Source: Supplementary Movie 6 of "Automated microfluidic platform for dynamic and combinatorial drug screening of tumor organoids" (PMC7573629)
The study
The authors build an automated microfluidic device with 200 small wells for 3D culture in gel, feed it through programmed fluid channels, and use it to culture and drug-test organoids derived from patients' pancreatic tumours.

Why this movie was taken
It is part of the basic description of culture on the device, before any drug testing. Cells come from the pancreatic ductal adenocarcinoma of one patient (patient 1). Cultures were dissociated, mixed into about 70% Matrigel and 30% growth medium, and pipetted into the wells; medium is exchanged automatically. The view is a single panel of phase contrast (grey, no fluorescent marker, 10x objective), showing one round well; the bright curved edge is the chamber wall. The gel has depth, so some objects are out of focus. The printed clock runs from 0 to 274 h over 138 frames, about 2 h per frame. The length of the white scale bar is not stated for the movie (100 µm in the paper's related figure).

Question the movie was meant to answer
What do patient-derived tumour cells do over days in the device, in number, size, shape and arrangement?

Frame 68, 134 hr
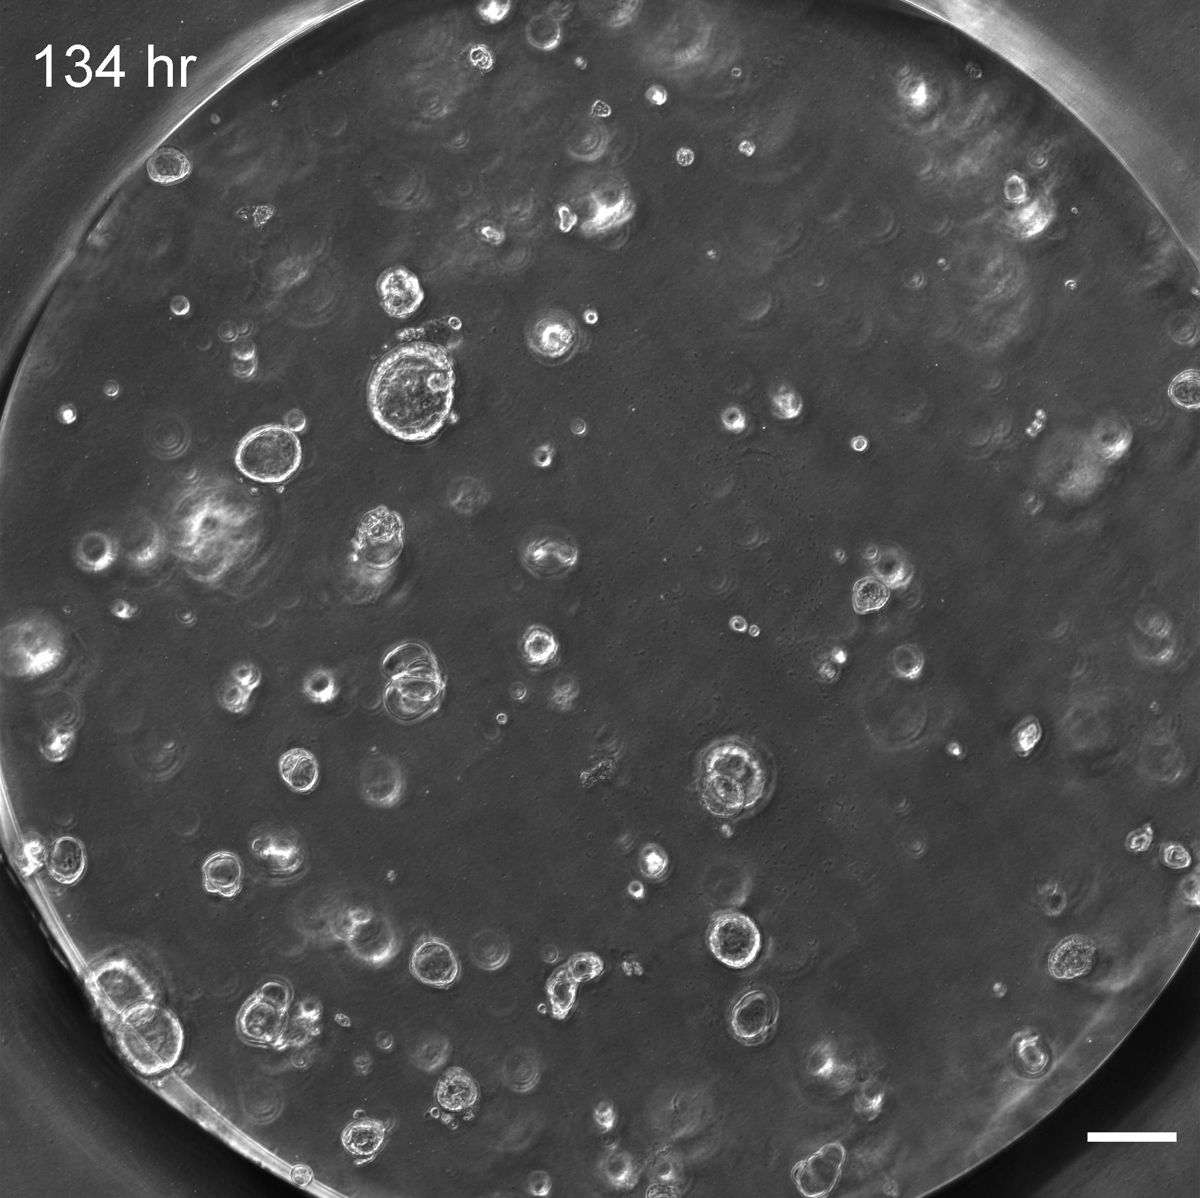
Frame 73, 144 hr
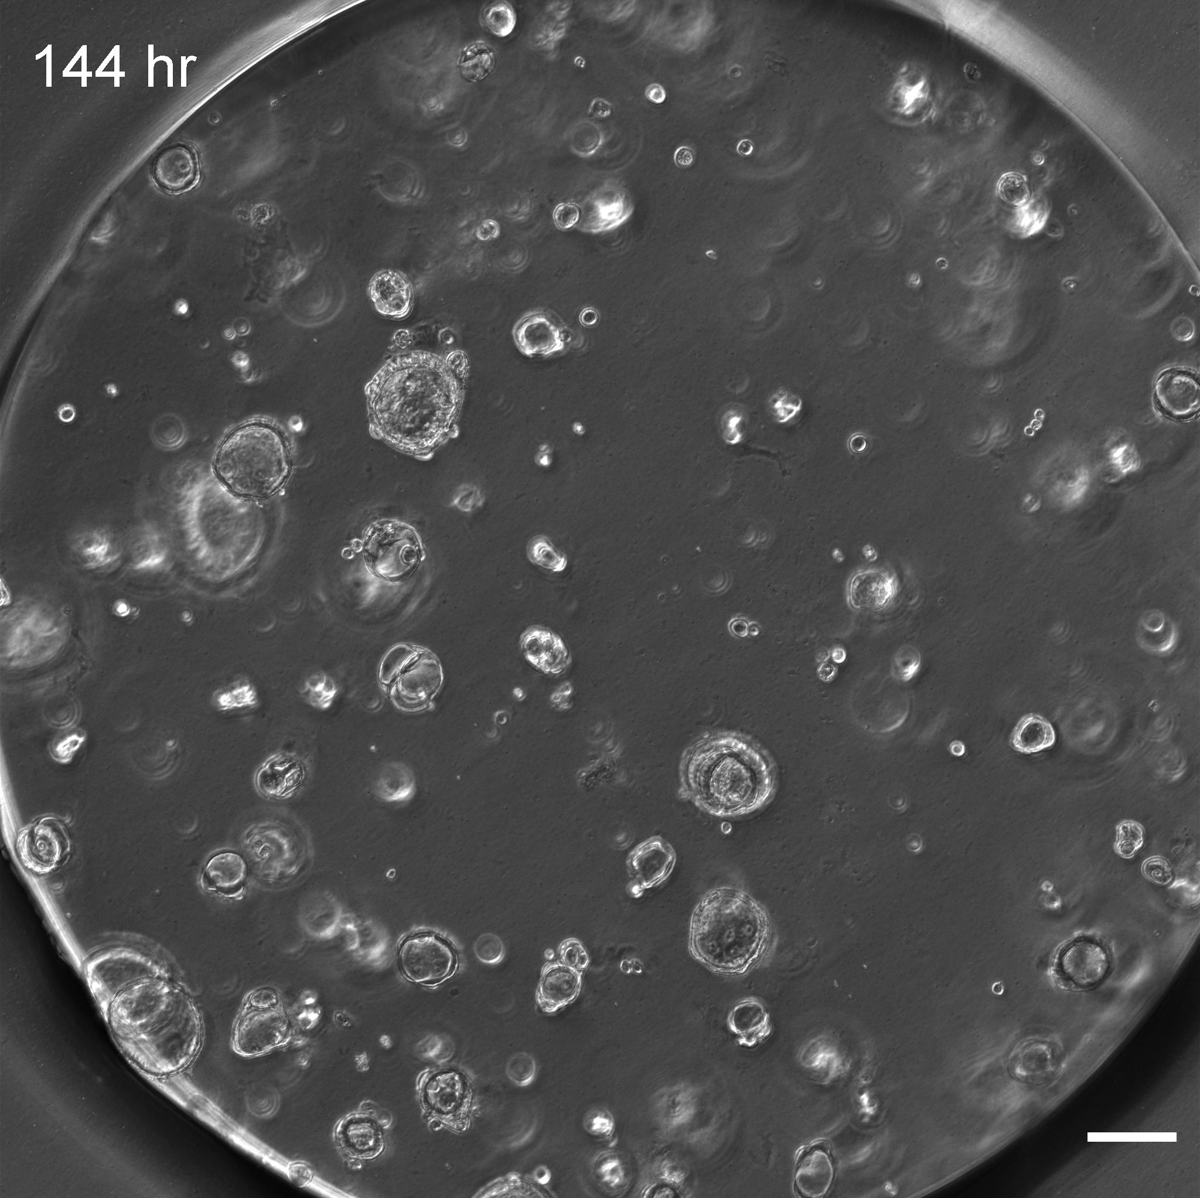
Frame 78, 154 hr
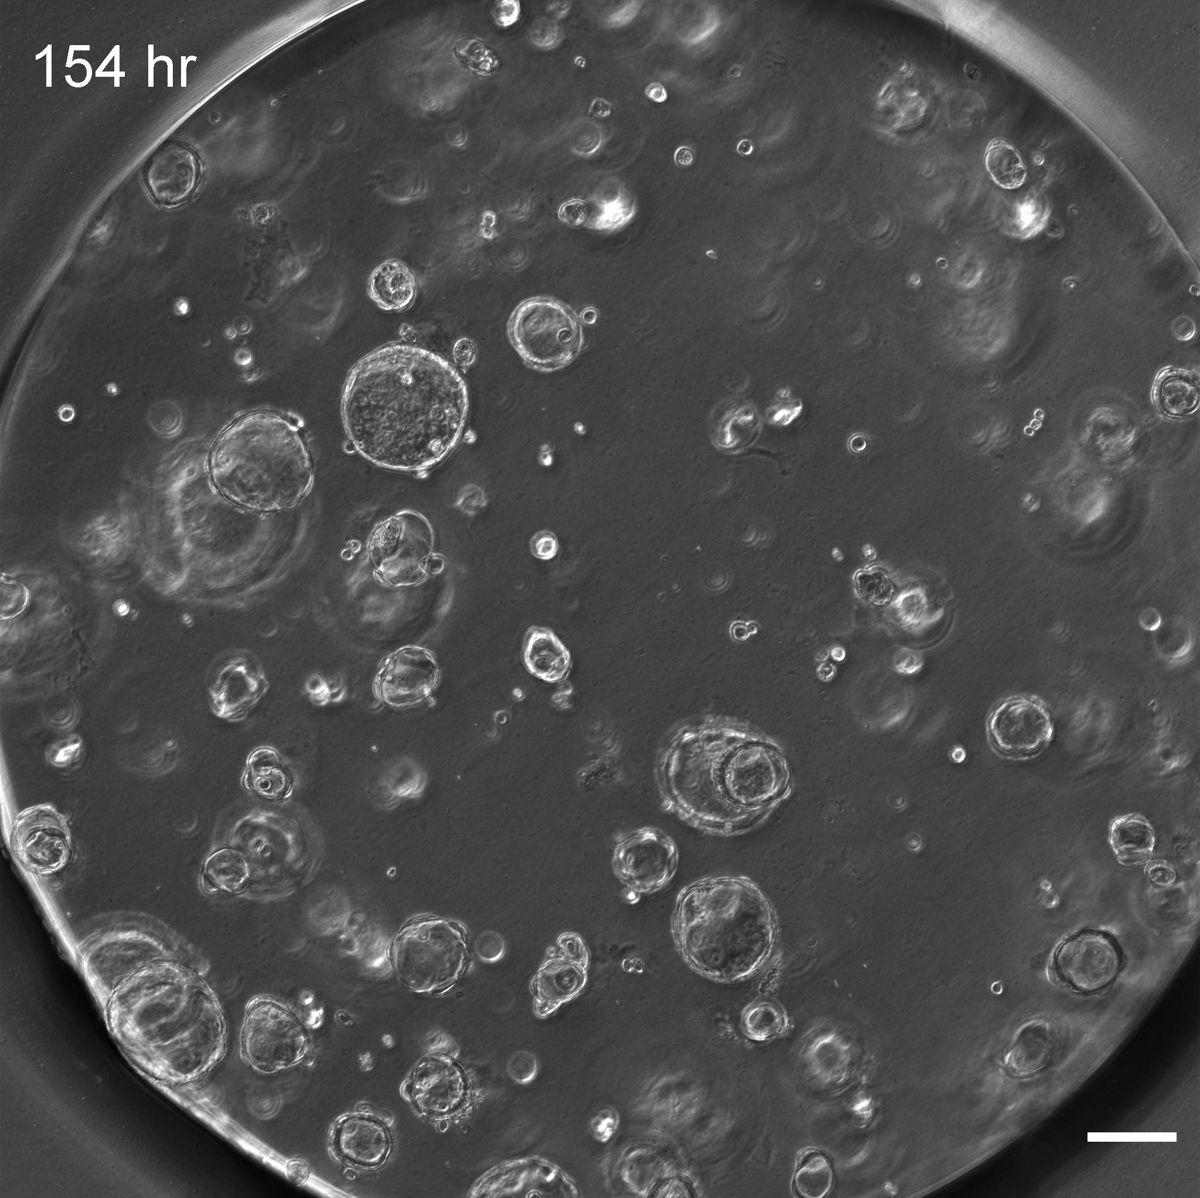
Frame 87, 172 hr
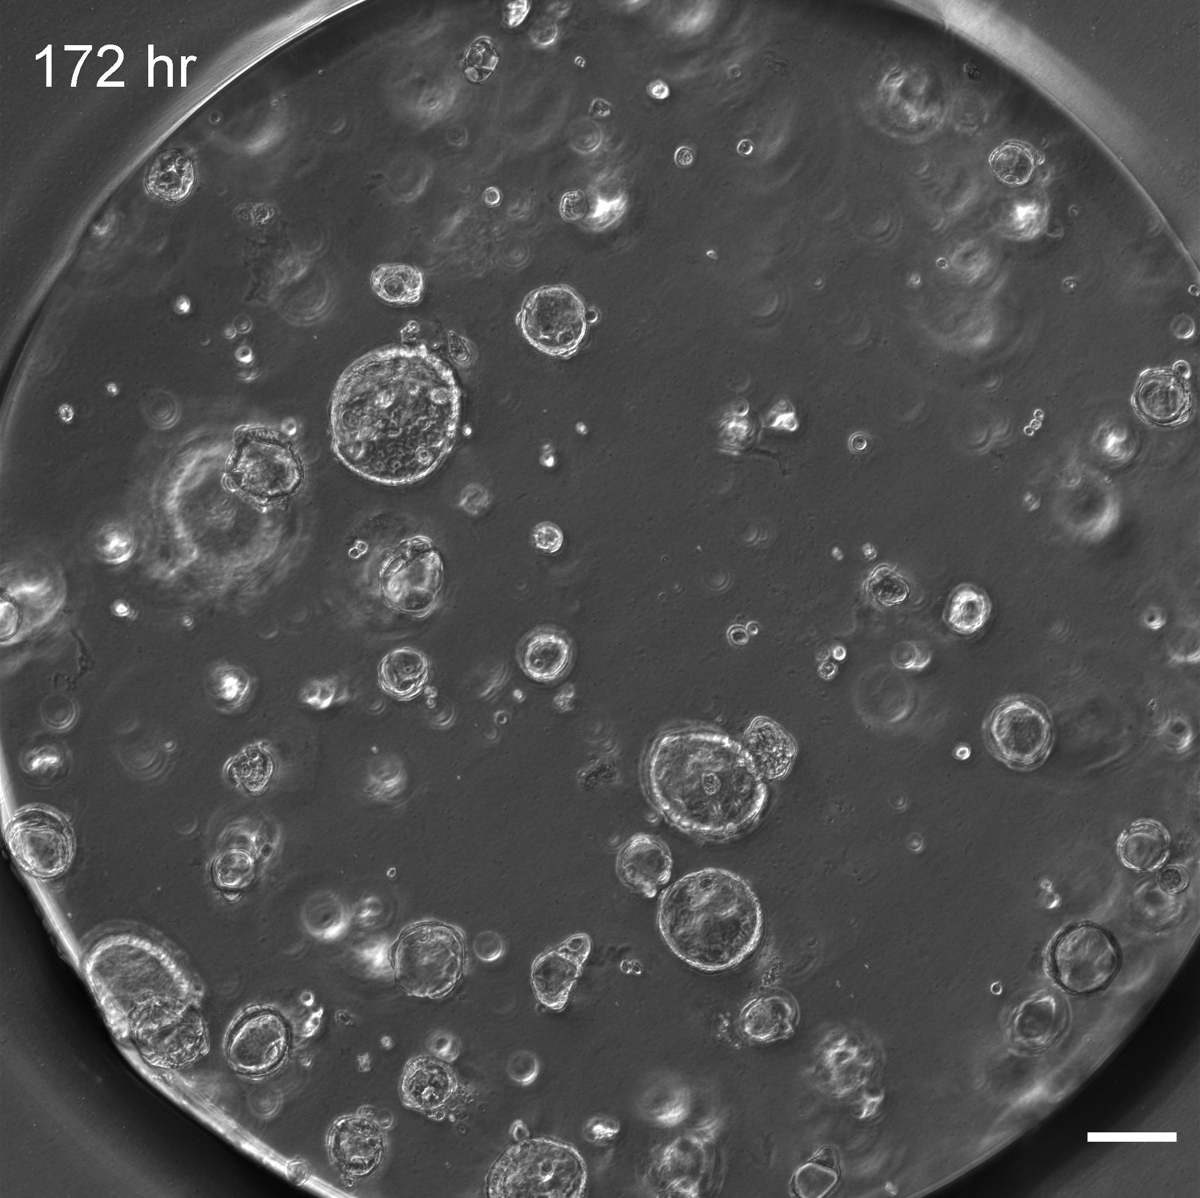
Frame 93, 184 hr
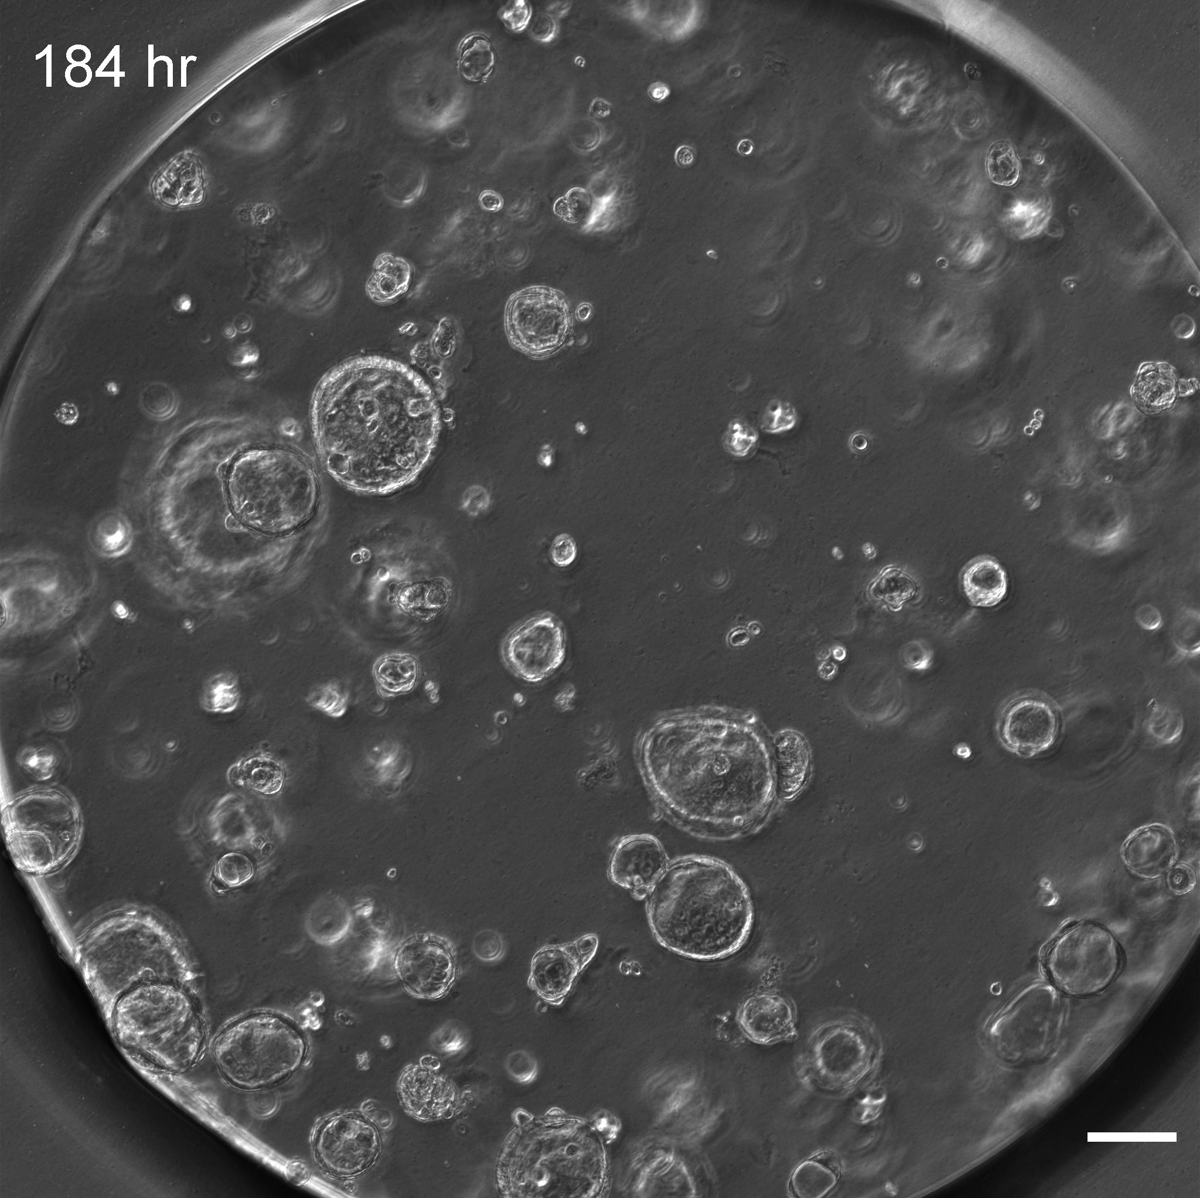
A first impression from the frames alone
Ratchet-like growth: each loss of fluid is followed by a larger peak size. Frames: this cyst shrinks and turns granular at 138-140 h, refills to a much wider sphere by 156-164 h, swells again to 202-206 h, vents partly by 212-216 h, and reaches its largest outline around 248-258 h before collapsing by 264 h. Successive peaks rise. Established: Hydra spheroids and other closed epithelia show slow osmotic swelling with sudden rupture. Inference: between ruptures the wall may gain cells, or the gel cavity may be permanently enlarged, so each cycle starts with more slack. If so, rupture may help set growth rather than merely interrupt it. Overlap with the deep cyst makes late widths less certain.

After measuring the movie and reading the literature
Tumour cysts regrow larger; rupture as cause unproven
A pancreatic tumour cyst deflates and refills to a larger size at least twice, but in its first big surge all eight other measured cysts in the well grew as well without a counted prior deflation, and its last and largest outline probably belongs to a merged pair of cysts.

Cysts grown from a pancreatic tumour are closed, fluid-filled epithelial shells. If a shell came back larger because it had leaked, rupture would help it grow. The first reader proposed this from one cyst. The decisive tests, counting wall cells and preventing swelling, cannot be run on this movie, so cause stays untested.

What is seen is partly as described. The cyst's radius, corrected for halo, fell from 51 to 41 pixels in one step at 138 h, passed its old size within six hours and reached 75 by 162 h. It later swelled to about 90 at 206 h and fell to 68 by 212 h. The last step fails: the wall to a deeper neighbour fades at 236-244 h, and at 264 h both lobes shrink together, losing about 43% of joint area. The largest outline probably belongs to a fused pair. This cyst's last separate peak was smaller than the one before.

Rising peaks are common: 14 of 19 successive pairs in eleven cysts, and the three smaller ones end at cut windows. Any growing, leaky object would give them. The useful comparison is with cysts that had not leaked. At 136-156 h nine of nine cysts enlarged, eight of them without a counted earlier fall, so loss was not necessary for that surge. In patient 2's movie nine of ten cysts roughly doubled in radius without a sustained loss.

Some measurements favour the ratchet. Counted from its trough, the collapsed cyst grew 1.64-fold by 156 h, more than six of the other eight. In the second surge, at 184-204 h, nine of eleven grew, but most had fallen beforehand, so that surge cannot tell the readings apart. A partial contribution of rupture therefore remains possible.

Growth is partly shared across the well: rates in seven cysts correlate at 0.25, above a time-shifted null (p = 0.0002), and seven of eleven shrank at 206-218 h while four grew. Speck spacing rules out zoom. The windows were picked after viewing the curves, there is one well, and synchrony fades after 218 h. Feeding every 38 h does not simply match surges about 50 h apart.

Figure 2 of the source paper pools areas for seven days and shows none of this; Supplementary Fig. 4 was not viewed. Inflation, collapse, net enlargement and fusion are published for pancreas organoids, with no link between collapses and cell number and no synchrony (PMC7903752). What is left as new is partial synchrony in one well.

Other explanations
1. Causal ratchet (loss leads to a larger next peak). For: 14 of 19 pairs larger; A passes its old peak within about 6 h without slowing; A from trough outgrew 6 of 8; most second-surge risers had fallen. Against: 8 of 8 cysts without a counted prior fall grew in the first surge; 9 of 10 patient-2 cysts grew without a sustained loss. Neither excludes a partial contribution. About 18%.
2. Continuous cell increase with independent random leaks. For: published for pancreas organoids (PMC7903752). Against: rate correlation 0.25 beyond null and stalled growth at 160-180 h. About 14% as the whole account.
3. Focus or magnification artefact. For: image shifts at 140 and 186 h lie near the surges. Against: speck spacing constant; first surge starts about 134 h, before the shift; outlines enlarge crisply. About 3%.
4. Overlap, not fusion, for the last peak. For: one focal plane. Against: partition fades and both lobes shrink together. About 20% for this sub-question; either way the last width is not A's alone.

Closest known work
Nearest, opened: PMC7903752 (Hof et al. 2021). Same: pancreas and cholangiocarcinoma organoids inflate, suddenly collapse and re-expand while area rises about six-fold; organoids fuse and join lumens. They saw no relation between oscillation events and changes in cell number, and no synchronised oscillation. Left as new: only the partial synchrony, in one well of human PDAC cysts.
Also opened: PMC11269295, mouse PDAC organoids, lumens swell and fuse; no repeated rupture with rising peaks in passages read.
Not opened, seen as search entries: PMC12238380, PMC12807866, PMC8664257.

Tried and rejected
Magnification or drift: rejected with inert specks. Background-brightness jumps as exchange markers: frequent, both signs, uninformative. First multi-cyst tracking gave nothing, rerun. Bad contours: G and I, late F, K, N, P and early H; cut from the peak table, but K, N, P stayed in late window medians and K, N in the synchrony test. Joint-outline contour failed at 212-214 h, not used. Movie 8 too noisy. Searches for hydraulically gated size control and gastric organoid oscillation found no open paper testing a ratchet.

